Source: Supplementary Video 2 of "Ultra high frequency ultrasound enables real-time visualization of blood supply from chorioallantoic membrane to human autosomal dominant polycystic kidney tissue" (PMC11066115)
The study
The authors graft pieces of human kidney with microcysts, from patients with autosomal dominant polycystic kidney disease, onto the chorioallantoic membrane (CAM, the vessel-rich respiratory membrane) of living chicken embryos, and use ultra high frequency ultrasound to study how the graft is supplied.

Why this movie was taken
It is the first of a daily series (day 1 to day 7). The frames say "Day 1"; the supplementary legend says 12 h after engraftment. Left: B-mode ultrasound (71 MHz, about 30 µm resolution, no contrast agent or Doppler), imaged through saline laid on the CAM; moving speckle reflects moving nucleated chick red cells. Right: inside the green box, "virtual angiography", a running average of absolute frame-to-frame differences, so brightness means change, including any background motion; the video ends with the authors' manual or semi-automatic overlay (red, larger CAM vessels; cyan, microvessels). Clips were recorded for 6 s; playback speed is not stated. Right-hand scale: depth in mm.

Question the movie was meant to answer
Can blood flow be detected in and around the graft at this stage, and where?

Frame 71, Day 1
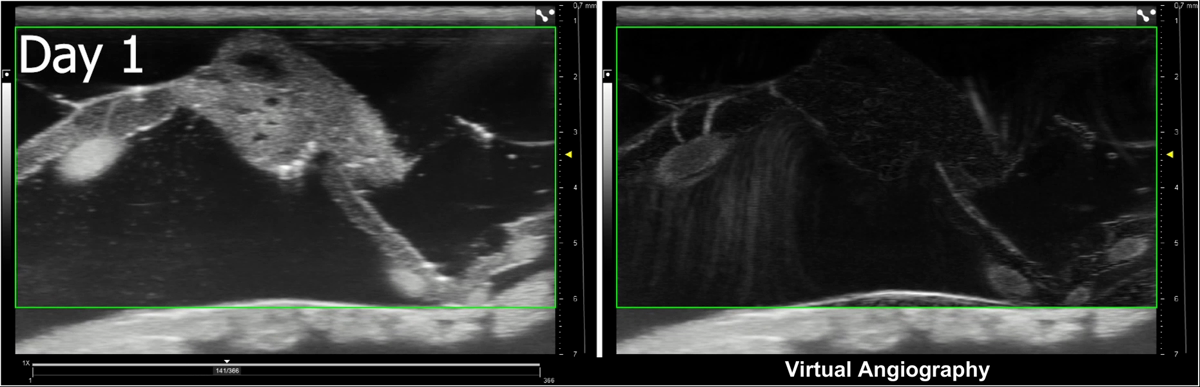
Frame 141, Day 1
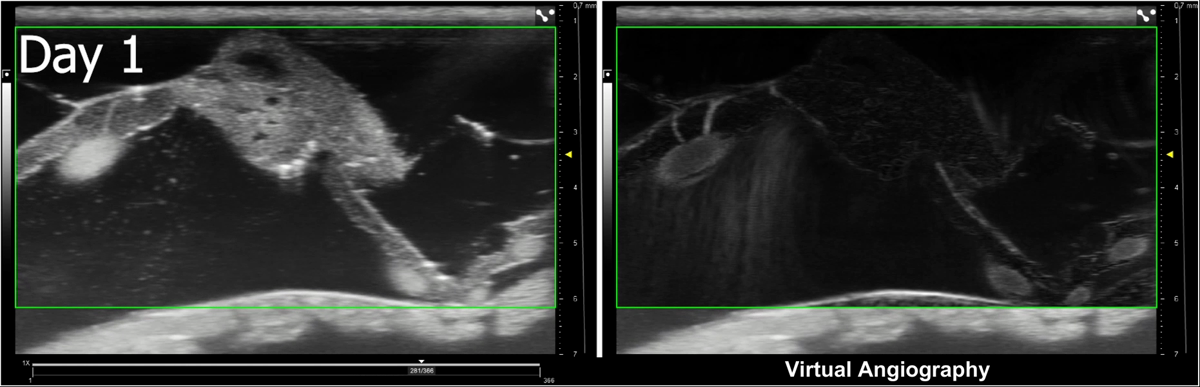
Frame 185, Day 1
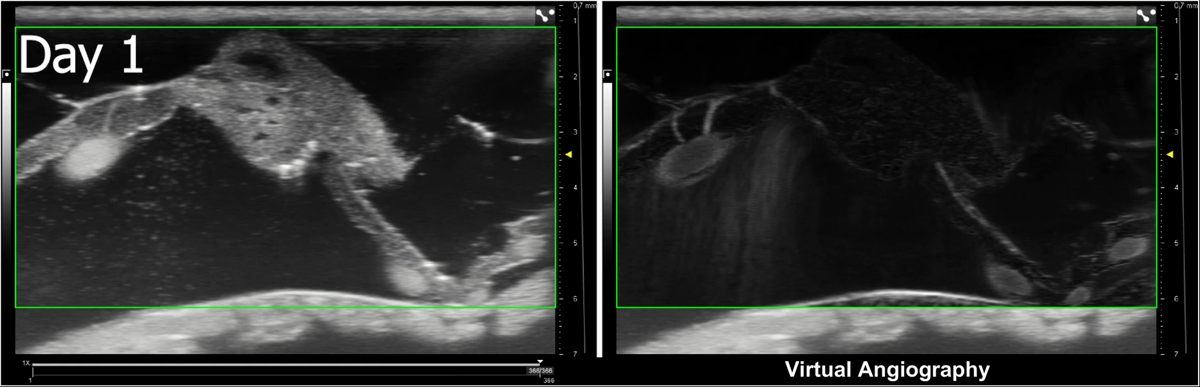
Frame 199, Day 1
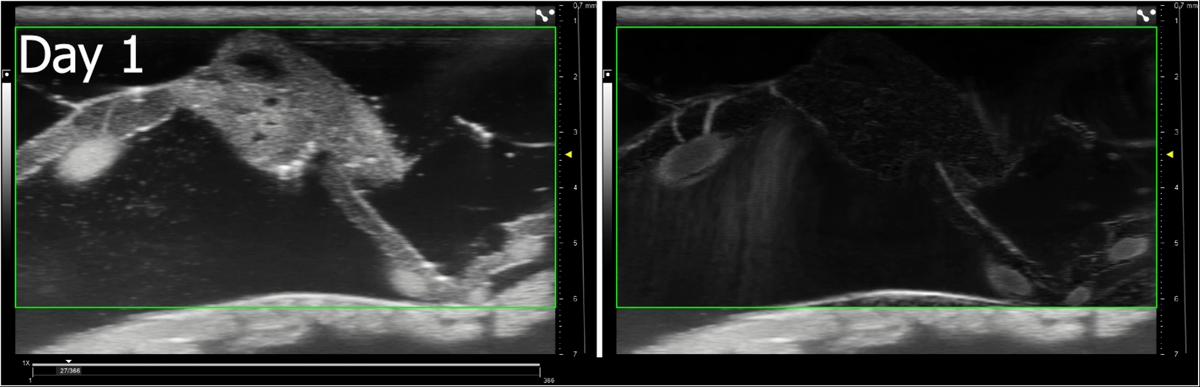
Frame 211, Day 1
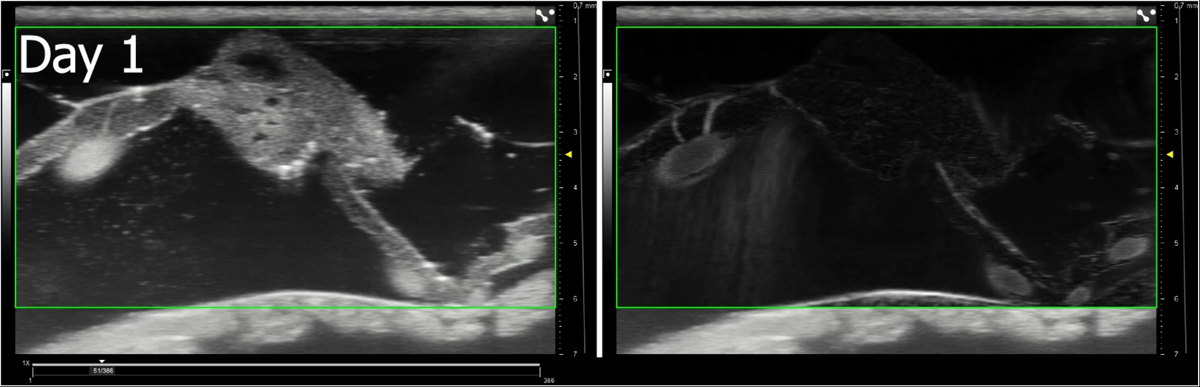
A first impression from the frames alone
The perfused membrane layer appears interrupted for roughly 2 mm beneath the graft's lowest part. Seen: while the map is accumulating, a trace runs from the large-vessel side into the graft's underside and fades. A second, stronger trace starts rather abruptly where the opposite membrane meets the graft. Between them, for about 2 mm if lateral and depth scales match, no continuous trace shows, although echoes from the graft's base and the deep tissue still return. The notes describe each trace but not the gap. Known: the CAM's outer capillary layer is normally a continuous sheet. Inference: the graft's weight may compress host capillaries, the membrane may have been abraded or pierced at grafting, or the vessels may leave the plane. If real, the thickest part of the graft would rest on the worst-perfused host tissue, so supply would have to enter from the sides. Attenuation through the graft could also weaken the map signal.

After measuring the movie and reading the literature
No detectable blood flow beneath the graft's middle
In one image plane of one kidney graft, half a day after it was laid on a chick egg membrane, moving blood shows at the graft's two flanks but not along about 2 mm beneath its lowest bulge; the cause is untested, and because no separate membrane can be made out there it may be torn or thinned rather than squeezed.

What could not be tested comes first: these files hold one plane of this graft, with no phantom, lectin filling or section of the same bed, so the cause of the gap is open.

The movie asks where chick blood reaches a human kidney graft at 12 h. The first reader noticed that the host's flow trace is broken beneath it. In this one clip the break is real. The authors' tracing is interrupted for about 2.1 mm. On their own map the two limbs stand 21-42 grey levels above their flanks, while paths through the gap reach 2-5, against 1.9 ± 1.7 for arbitrary lines in the graft. My map from the raw ultrasound agrees. One short edge line reached 11.6, above the null maximum, but was flat after local motion was regressed out; both limbs survived, the left one modestly.

Shadowing by the graft is not the favoured explanation but is not excluded. The embryo surface behind 1.9-2.4 mm of graft still echoes at 189-205 grey levels and the gap tissue is bright. But the visible traces I can use as controls lie under thinner graft, about 1.6 mm, and weak flow could be missed: normalised decorrelation barely detects the left limb.

The interpretation needs changing. The reader pictured squeezed capillaries. In the averaged image no distinct membrane is seen under the bulge: the left sheet tapers into the underside and the right one inserts at a notch. I infer breach or thinning as most likely, about 45%; acoustic merging, compression, out-of-plane vessels and attenuation remain.

It does not repeat cleanly: 0 of 4 other movies show a vessel-free gap. The only other 12 h movie has limbs that stop at the graft's edges, but two large vessels flow at its base. Vessels lie beneath the middle on day 2 and a continuous trace on day 3, day 7 is unusable, and the paper does not show that these clips are the same egg and plane. Another 12 h graft has an almost continuous chicken CD31 line beneath it, which speaks against any general rule.

The source figure draws the break, and the companion legend says vessels enter from right and left, without discussing a gap. The nearest opened paper describes thinned or discontinuous epithelium under laryngeal carcinoma implants, with dense vessels below. My searches found no report of this flow gap. It is a sound single-plane observation of modest interest; a 3D sweep with lectin filling would settle it.

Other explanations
1. Capillaries present but compressed or stagnant (about 20%). For: endothelium can persist under a 12 h graft; in Video 1 larger vessels flow at the graft base without a sheet trace. Against: no membrane layer is seen here to be compressed. No pressure or stasis measurement.
2. Vessels leave the plane, or flow too slow or sparse to register (about 20%). For: a single 2D plane; normalised decorrelation shows the right limb but barely the left, so weak flow could be missed. Against: a local search finds no flow-like line after motion removal.
3. Attenuation by the graft (about 13%). For: the gap at x 240-320 lies under 1.9-2.4 mm of graft; my positive controls are shallower (the right limb starts under only about 1.6 mm of graft by eye, because the automatic column count there includes the membrane itself; the day 3 trace lies under a similar depth), and there is no phantom. The deep-surface echo beside the graft was cropped, so has no matched reference. Against: that surface still echoes at 189-205 grey levels under those columns, and the gap edge is bright (mean 137-146, fluid ~30). If display is log-compressed (usual, not stated), fluctuation should not scale with attenuation above the noise floor.
4. Display or codec artefact (about 2%): the break persists on reanalysis of the raw side.

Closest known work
PMC11066115 (source, opened): the break is drawn but not discussed; Fig. 5A argues against a general absence of host endothelium.
PMC4619851 (opened at passages), nearest elsewhere: laryngeal carcinoma pieces on CAM, with regions under implants of 'thinned and even discontinuous epithelium'. Same: local membrane thinning or discontinuity under an implant. Different: tumour, histology over days, no flow measured, and dense rather than missing vessels immediately below. What is left as new is only a flow gap of about 2 mm in one live plane at 12 h.
PMC9277080 (opened at passages, kidney explants on CAM): perfusion after engraftment; the passages returned do not address a central gap.
PMC10000919, PMC2838906, PMC12893948: search abstracts only, not opened.
Searches in checks found no report of such a gap; open papers only.

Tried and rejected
Rejected as flow: the faint 0.7 mm line along the bulge's lower edge (11.6 in the search), flat after motion regression. Normalised decorrelation at lag 8 was dark in the gap but nearly blind to the left limb, so not counted as evidence of absence. The hand-drawn 'gap base' path in Video 1 scored 22.3 (66% >8), which goes against a clean repeat; it crosses the two large vessels and a moving membrane. Day 7 map unusable. First script failed on an import. Graft-thickness columns at x 340-400 include the right membrane, so they are not used as attenuation controls.

